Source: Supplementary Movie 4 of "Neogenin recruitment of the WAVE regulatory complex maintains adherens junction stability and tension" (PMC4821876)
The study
The authors use siRNA to deplete Neogenin, best known as an axon guidance receptor, in cultured monolayers of the human colorectal tumour line Caco-2, and examine cell-cell junctions, cadherin and the actin cytoskeleton.

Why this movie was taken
It is part of a laser nanoscissors test of junctional tension. A small region of a cell-cell junction is cut with a two-photon laser (760 nm) and the movement of the vertices at the ends of the junction is tracked. These cells were cotransfected with Neogenin siRNA and E-cadherin-GFP (green, marks the junction); a separate movie shows control siRNA. Single panel, confocal, live at 37 °C. The methods give 1.6 s per frame, with the first two frames used to measure stable GFP fluorescence; the file has 10 frames, about 9 distinct. The first frame is printed 0 s. The dashed white box is not explained, but is probably the targeted region. No scale bar is visible.

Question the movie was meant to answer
When the junction is targeted with the laser in Neogenin siRNA cells, do its vertices move, and if so how far and how fast?

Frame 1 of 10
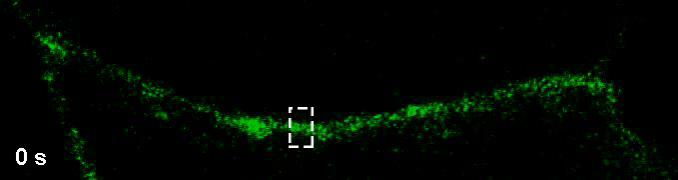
Two Caco-2 epithelial cells hold each other along the contact that crosses this view. At each end it meets the borders of neighbouring cells, forming the vertices that will be tracked. E-cadherin molecules on the facing membranes bind one another, and inside each cell catenins link them to cortical actin. In epithelia generally, myosin II pulls on that actin, so a junction is held under tension and its vertices spring apart within seconds when it is cut; the initial speed reflects tension relative to local drag. The cut therefore asks whether cells treated with Neogenin siRNA still load this junction.

At 0 s the junction appears uncut: E-cadherin-GFP runs almost continuously between the vertices and through the boxed segment, probably the target. The cadherin is uneven, with denser clusters beside the box and further along, joined by fainter, granular stretches, some of which could reflect low signal in a fast scan. The contact also bows between its vertices instead of running straight. That would fit a slack junction, but a pressure difference between the two cells could curve a tense one too, so shape alone cannot settle it. Actin, myosin and Neogenin are not labelled, and knockdown cannot be judged here.

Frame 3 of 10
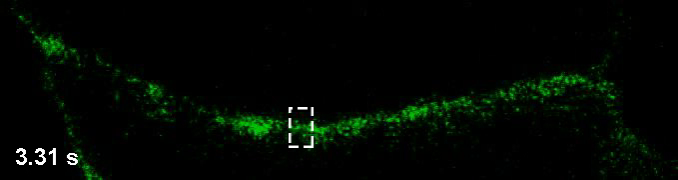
The junction is still whole at 3.31 s and keeps its length. The cadherin clusters at its two vertices stay where they were, and the bow between them neither straightens nor opens. The neighbouring cell borders also show no shift that stands out from the grainy signal.

Within the boxed segment, E-cadherin-GFP is thinner on one side, next to the dense cluster, but still present on the other. The segment keeps about three quarters of its signal, and equally short stretches elsewhere on the contact vary by more than that, so this is most likely the ordinary graininess of sparse cadherin in a fast scan rather than laser damage. The image printed 1.66 s repeats the first one, so this is only the second independent view of the junction. With the contact unbroken, it is best read as the second of the two baseline frames the methods describe. The steady vertices therefore set the noise level against which any recoil must be judged; they do not yet report tension.

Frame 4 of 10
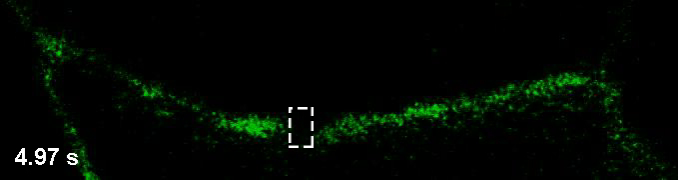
The laser has now hit the junction. Between 3.31 and 4.97 s, the boxed segment loses essentially all its E-cadherin-GFP, while the cadherin clusters on either side persist. So abrupt and local a loss fits the pulse, not cadherin turnover. Loss of GFP alone does not prove that the cortex was severed, since a two-photon pulse can also bleach the tag.

The dark gap reaches slightly past the box, mainly on the side away from the dense cluster. The cut ends may have drawn back a little, or bleaching may have spread. The vertices show no separation above the noise of about 1% of junction length, and the contact keeps its bow. In the companion control siRNA movie, the vertices have already parted by about 5% of the junction's length at the same printed time, so a recoil of that size would be plain here. If the actomyosin was cut, its absence suggests the junction carried little tension or faces high drag. But this is at most one frame after the pulse, so slower relaxation could still follow.

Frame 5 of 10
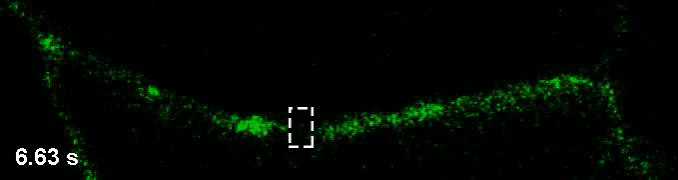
The targeted junction has barely relaxed, although more than one frame interval has passed since its E-cadherin-GFP disappeared. The gap stays dark but does not clearly widen: the dense cluster on one side and the sparser cadherin on the other keep their edges about where they were. This favours bleaching or a local cut over the ends being steadily pulled apart. The lack of refilling is expected, since junctional E-cadherin in epithelia usually exchanges over tens of seconds to minutes.

The cadherin at one vertex, on the dense-cluster side, may sit slightly further outward, but the shift is about as small as the graininess of the signal, and the opposite vertex shows no convincing matching move. In epithelia, recoil is usually fastest just after a cut, so if the cortex was severed, this suggests low stored tension or strong drag. An incomplete cut would look similar, and only comparison with control siRNA could tie it to Neogenin loss.

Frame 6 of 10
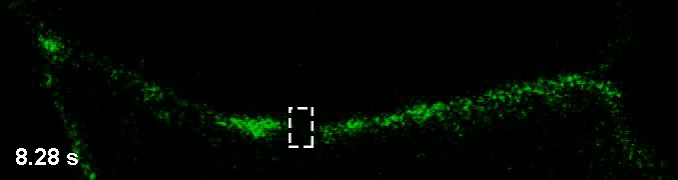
The junction still shows no clear recoil, now at least two frame intervals after its E-cadherin-GFP was lost. The vertex on the dense-cluster side has not moved further outward, so the slight shift I raised at 6.63 s was probably signal noise. At the opposite vertex, cadherin extends a little further toward the neighbouring cell, but that border is too sparse and patchy to call this displacement from a single frame.

The gap remains dark and about as wide as before. The dense cadherin cluster beside it changes outline while staying in place, which fits noise or small local rearrangement better than a cut end being dragged away. If the actomyosin cortex was severed, its stored tension was probably low or drag has kept relaxation very small; bleaching without a full cut remains possible. The preserved bow adds no sign of released tension.

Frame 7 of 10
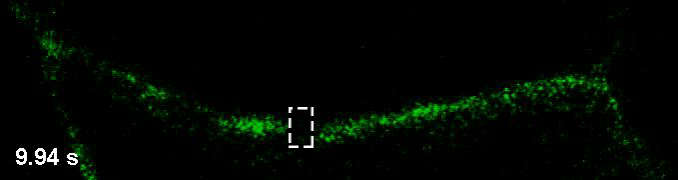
The junction still holds its length, and 5 s after the E-cadherin-GFP loss was first seen, no outward movement has built up at either vertex. The extra reach of cadherin toward the neighbouring cell that I noted at 8.28 s has not persisted: the signal at that vertex now lies slightly back toward the junction, so it was probably patchy sampling of a sparse border. At the vertex on the dense-cluster side, cadherin looks more diffuse but stays centred in nearly the same place.

This weakens the idea of a slow recoil held back by drag, because even slow relaxation should add up in one direction, whereas these shifts reverse. If the actomyosin was severed, low stored tension is now the simpler reading, though very high drag or bleaching without a full cut cannot be excluded. The gap keeps its width and stays dark, so its flanks are neither being pulled apart nor visibly resupplying cadherin.

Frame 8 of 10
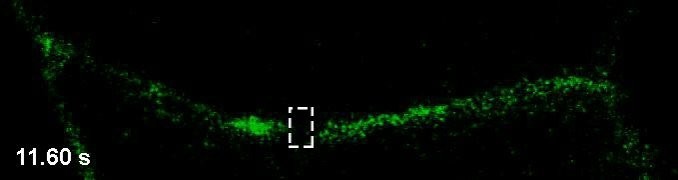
The junction still shows no recoil that I can trust, about 6.6 s after its E-cadherin-GFP loss was first seen. At the vertex on the dense-cluster side, cadherin lies slightly further outward, and the upper part of the adjoining border leans the same way. The shift is tiny relative to junction length, though, and similar to the one at 6.63 s that did not last. The opposite vertex makes no matching move.

The cut flanks give an independent check. If released tension were pulling that half of the junction outward, the dense cluster beside the gap should probably travel with its vertex, but it stays put, looking only more compact and brighter. The small vertex shift is therefore more likely sparse signal or local border movement than relaxation of the whole half-junction. Low stored tension remains the simpler reading if the actomyosin was severed, while bleaching without a full cut is still not excluded.

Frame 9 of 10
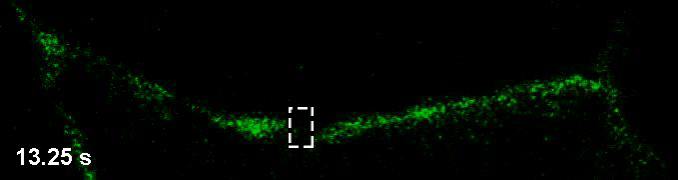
The junction keeps its length to 13.25 s, about 8.3 s after its E-cadherin-GFP loss was first seen, so no sustained recoil has developed. At the vertex on the dense-cluster side, the cadherin does not continue the slight outward lean seen at 11.60 s. Cadherin at the opposite vertex also gives no outward step, and the bright patch midway along that half of the contact stays in place apart from changes in its grain.

The dense cluster beside the gap looks broader and less compact again, reaching nearer the box, so its brightening at 11.60 s was probably fluctuation. Its flank is not being drawn away, and the gap itself remains dark, without clear refilling. If the laser severed the actomyosin, the junction probably stored little tension in these Neogenin siRNA cells. Bleaching without a full cut would look the same here, and attributing low tension to Neogenin loss needs the control movie.

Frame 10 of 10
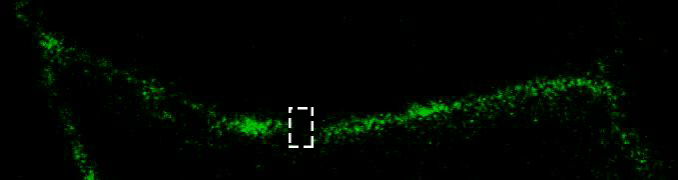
The junction ends the movie about as long as it began, with no recoil building up at either vertex. The final frame carries no printed clock; at the usual interval it would fall about 10 s after the E-cadherin-GFP loss was first seen. Cadherin at the vertex on the dense-cluster side is more compact but centred in nearly the same place, and the adjoining border differs only in which sparse patches are visible. The opposite vertex makes no clear outward step. Any net separation is below about 1% of junction length.

Both flanks of the gap hold position, the bow persists, and the gap stays dark, so cadherin has not visibly refilled it. Across the series, small vertex shifts came and went without adding up. The companion control siRNA junction behaves very differently: its vertices part by about 5% of its length by the first image after the pulse and nearly 10% by the end, while its cut ends draw back from the box. The method can therefore release a loaded junction and not merely bleach it, although that does not prove this cortex was severed. The simpler reading is that this junction stored little tension, as might happen if Neogenin loss weakens contractile actin at the junction; one junction per condition cannot establish that cause.

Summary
Two Caco-2 cells adhere through E-cadherin, which catenins link to cortical actin. In epithelia generally, myosin II tenses that actin, so cutting a loaded junction makes its vertices spring apart within seconds. From 0 to 3.31 s this Neogenin siRNA junction was whole and bowed between its vertices, with E-cadherin-GFP in uneven clusters running through the boxed segment. Between 3.31 and 4.97 s the segment abruptly lost its E-cadherin-GFP, which fits the laser pulse rather than cadherin turnover. From then to the last frame (no clock, probably about 15 s), the vertices showed only small, reversing shifts. The flanking clusters stayed in place, the bow persisted, and the gap neither widened nor visibly refilled. The companion control siRNA junction recoiled at once and kept opening. If the actomyosin was severed here, this junction probably stored little tension. Very high drag, or bleaching without a full cut, could look similar.

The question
The vertices do not measurably move apart. Against the two independent images before the pulse (those printed 0 and 1.66 s are the same), net separation averages about 0.3% of junction length and never exceeds about 0.6%, which is within the noise of roughly 1%. No outward speed can be distinguished from zero. In the control siRNA movie, the vertices part by about 5% of junction length by the first image after the pulse, and nearly 10% by the end, with more than half the movement in that first step. A recoil of that size would have been obvious here. Without a scale bar I cannot give micrometres. The movie answers clearly that there was no large recoil in this junction, but only partly what that means. The control shows that the method can release tension, not that this cortex was fully cut, and one junction per condition cannot assign the low tension to Neogenin loss.

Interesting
First, the bow survives the loss of GFP. A tense contact curved by a pressure difference should probably change shape when cut, so the contact may be slack, or cortex outside the gap may support it. The persistence is clear; the cause is uncertain. Imaging labelled actin and myosin during ablation, with and without myosin inhibition, would test this.

Second, the dense cadherin cluster beside the gap holds its position while its outline fluctuates. It may be anchored to actin or neighbouring membrane, although about 15 s is too short to show long-term stability: E-cadherin stays at junctions for about 4 min on average in MDCK cells [PMC4457789]. FRAP and tracking with actin disrupted, in control and depleted cells, would test anchorage.

Third, the dark gap extends past the box mainly on the side away from the dense cluster, already at 4.97 s, and its edges then stay fixed, whereas the cut ends in the control keep drawing back. This could be slight immediate retraction, or bleaching made more obvious where cadherin is sparse; I favour the latter, weakly. A membrane dye and an actin marker, with the pulse placed at different distances from clusters, would separate them.

